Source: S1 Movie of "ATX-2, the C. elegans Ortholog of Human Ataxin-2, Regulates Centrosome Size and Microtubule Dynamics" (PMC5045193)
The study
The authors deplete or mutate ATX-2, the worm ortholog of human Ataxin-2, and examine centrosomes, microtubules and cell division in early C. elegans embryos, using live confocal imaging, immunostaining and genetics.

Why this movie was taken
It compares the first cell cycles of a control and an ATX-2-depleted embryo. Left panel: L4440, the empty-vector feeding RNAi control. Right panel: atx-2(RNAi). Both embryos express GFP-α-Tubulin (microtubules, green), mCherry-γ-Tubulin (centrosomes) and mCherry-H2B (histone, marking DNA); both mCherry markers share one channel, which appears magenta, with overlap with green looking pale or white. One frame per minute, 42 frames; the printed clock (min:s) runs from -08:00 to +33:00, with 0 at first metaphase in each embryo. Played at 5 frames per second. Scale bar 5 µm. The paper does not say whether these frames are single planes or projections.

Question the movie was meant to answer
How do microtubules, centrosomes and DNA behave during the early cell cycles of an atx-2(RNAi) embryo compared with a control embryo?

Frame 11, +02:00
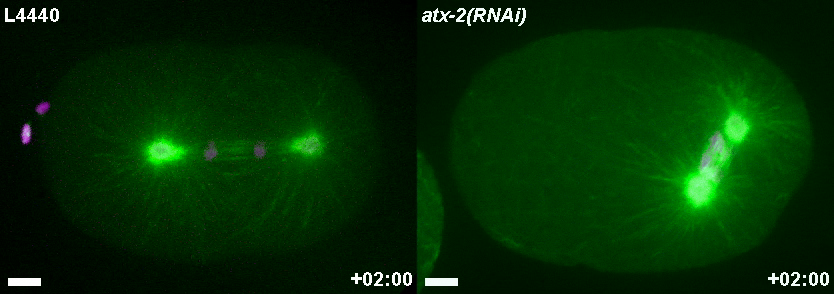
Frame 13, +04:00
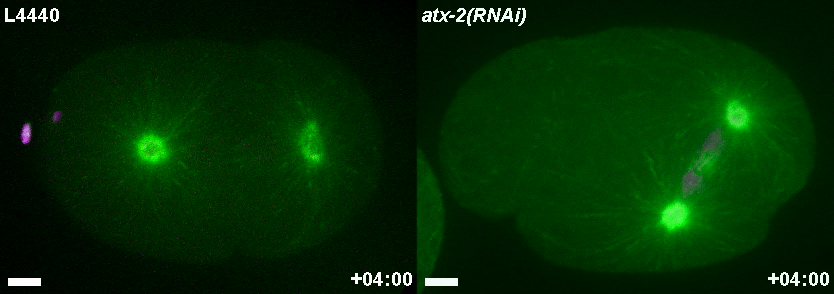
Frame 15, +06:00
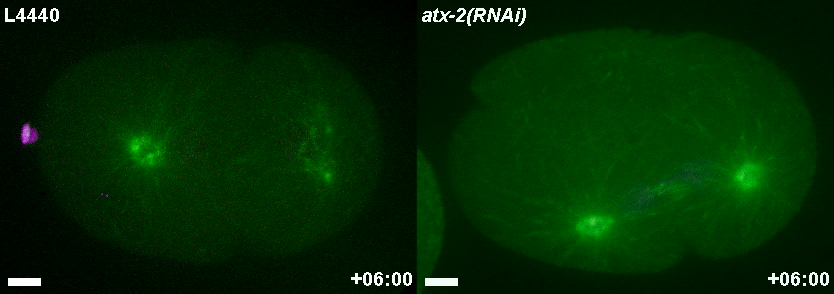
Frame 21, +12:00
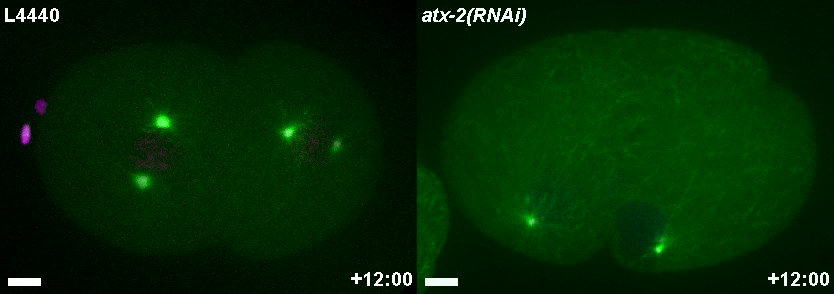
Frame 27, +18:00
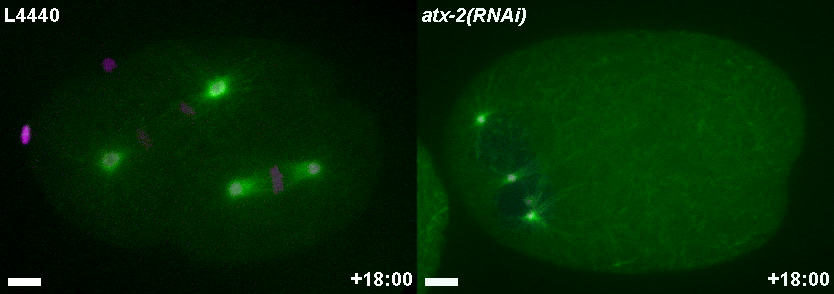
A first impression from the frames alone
The undivided cell seems to turn end over end inside its eggshell by roughly a half turn, in one direction. Seen: distant indentations pass in one rotational sense from the lower anterior side, over the anterior end, along the opposite flank and around the posterior end. In the same sense, spindle and nuclei travel from the posterior, along one flank, to the anterior end. Estimated by eye, the segments add up to about a half turn in 15 to 18 minutes. The neighbouring embryo and the shell-fitted outline stay put, so stage drift is unlikely. Known: zygotes can rotate around the long axis near the first cytokinesis. A turn about a short axis, forcing an elongated cell to reshape continuously, is less expected. Inference: a cell uncoupled from the eggshell, or an unbalanced cortical or microtubule drive, could keep it turning.

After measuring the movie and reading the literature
Undivided worm embryo keeps turning inside its shell
In one of the two ATX-2-depleted worm embryos filmed through a failed first division, surface dents, the spindle and then both nuclei travelled clockwise round the inside of the eggshell by roughly a third of a turn, while the cause, and whether the whole cell turned to the end, remain untested.

The tests that would settle this, 3D tracking of cortex and yolk granules, myosin perturbation and more embryos, cannot be made from this file. The count is one embryo of the two atx-2(RNAi) embryos filmed at this stage; the other, S2, does not rotate.

In the rotating embryo the first spindle lies across the short axis near the posterior end, and division fails. As anaphase proceeds, dents form in the surface and travel. In an unrolled outline, 3 of 3 tracked dents move clockwise, by 0.28, 0.20 and 0.28 of the perimeter up to frame 25, and the last perhaps by 0.37 up to frame 29. The spindle turns the same way and meets the long axis at frame 18; the line through the nuclei ends 144 degrees from its start. Cytoplasmic texture shifts clockwise in 8 of 9 ring-by-time blocks in frames 12-25, at low correlation. Outline and neighbour are steady from frame 13, and control furrows keep their angle until the next division.

Other measurements limit the claim. The motion is not rigid: one dent covers about 1.6 times the arc of the others. The innermost texture does not shift at first. In frames 26-30 texture moves only about 1 um/min, and in the inner ring no more than in comparison frames, while the remaining dent merges with a posterior gap. Local PIV favours clockwise in 16 of 20 frame pairs, without a null. So the surface, spindle and part of the cytoplasm turn together until about frame 25; afterwards the nuclei travel on, perhaps without the cell. A half turn of the whole cell is not shown.

The nearest paper opened is Middelkoop et al. (PMC11194556): ring tension rotates a misaligned dividing cell inside the shell until its spindle meets the long axis, shown in the AB cell and in mouse zygotes. The timing here fits up to frame 18, though ring tension was not measured. Normal embryos can already rotate in the shell, so no ATX-2-specific uncoupling need be invoked. Compressed zygotes also show rotational cortical flow (PMC6803361). What might be new is continued turning past alignment in an undivided zygote. A cited but unretrieved paper on axis convergence may bear on rotation of the zygote.

The source text and legends read, and Figs 1, 2, 5 and 7, report spindle and cytokinesis defects but no rotation. Figs 3, 4, 6, the supplementary figures and tables and S4 Movie were not opened. I score this as a new case of a known kind, from one embryo, cause untested.

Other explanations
1. Cortical flow or travelling contraction, nuclei carried along. For: A moves about 1.6 times as far as B and C; late texture lags. Against: inner and mid texture move clockwise in frames 16-25. About 30% for frames 12-25, higher afterwards.
2. Only nuclei and spindle migrate. Against in frames 12-25: dents A and C circulate away from them. About 5%; for frames 26-31 a serious rival.
3. Roll about the long axis seen in projection. Against: A passes the anterior pole and C reaches the posterior pole; nuclei stay in focus. About 5%; added tilt not excluded.
4. Stage or shell drift. Against: neighbour and outline steady from frame 13. Under 3%.
5. An ATX-2 eggshell defect freeing the cell. For: atx-2(b261) has eggshell defects. Against: normal embryos are described as free to rotate. Not a rival to turning; untested as its cause.

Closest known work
Nearest opened: PMC11194556 (Middelkoop 2024; checks, about half the text plus keyword passages, no SI). Ring tension rotates a misaligned AB cell and whole embryo inside the shell until the spindle meets the long axis; mouse zygotes align too. Same: onset with cytokinesis, surface and spindle turning together. Differs: their worm rotation is in the DV-LR plane at two cells and stops at alignment; here it is in the AP plane of an undivided zygote. Left as new: possible continuation past alignment, in one embryo.
PMC6803361 (opened, passages): rotational cortical flow in compressed zygotes; not end-over-end turning of a failed division.
PMC12426773 (opened, passages): atx-2(b261) eggshell defects, transverse spindle, failed cytokinesis; no rotation in the passages read.
PMC7394549, PMC4269833 (abstracts only): chiral counter-rotating flows.
Citations only, not retrieved: Gnazzo 2016 on atx-2, Schonegg 2014 on rotation, and Bhatnagar, 'Axis convergence in C. elegans embryos' (reference 59 of Middelkoop), which by its title may already cover in-plane rotation of the zygote.

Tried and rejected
First segmentation failed, replaced in a check. Dips at 130-190 deg in frames 26-32 and at 106 deg in frame 24 are probably dark nuclei and are not used. PIV is too noisy at one frame per minute. Repeats sought in S2, S3, S5, S6, S7: none. Searches for over-rotation after failed cytokinesis found none, but cover open titles and abstracts only. Handedness not assignable: viewing side unknown. Corrected from my first version: B's end point, a statement that the nuclear pair moved fastest after furrow regression (the fastest axis step is frames 13-14), and the weight given to C after frame 25.

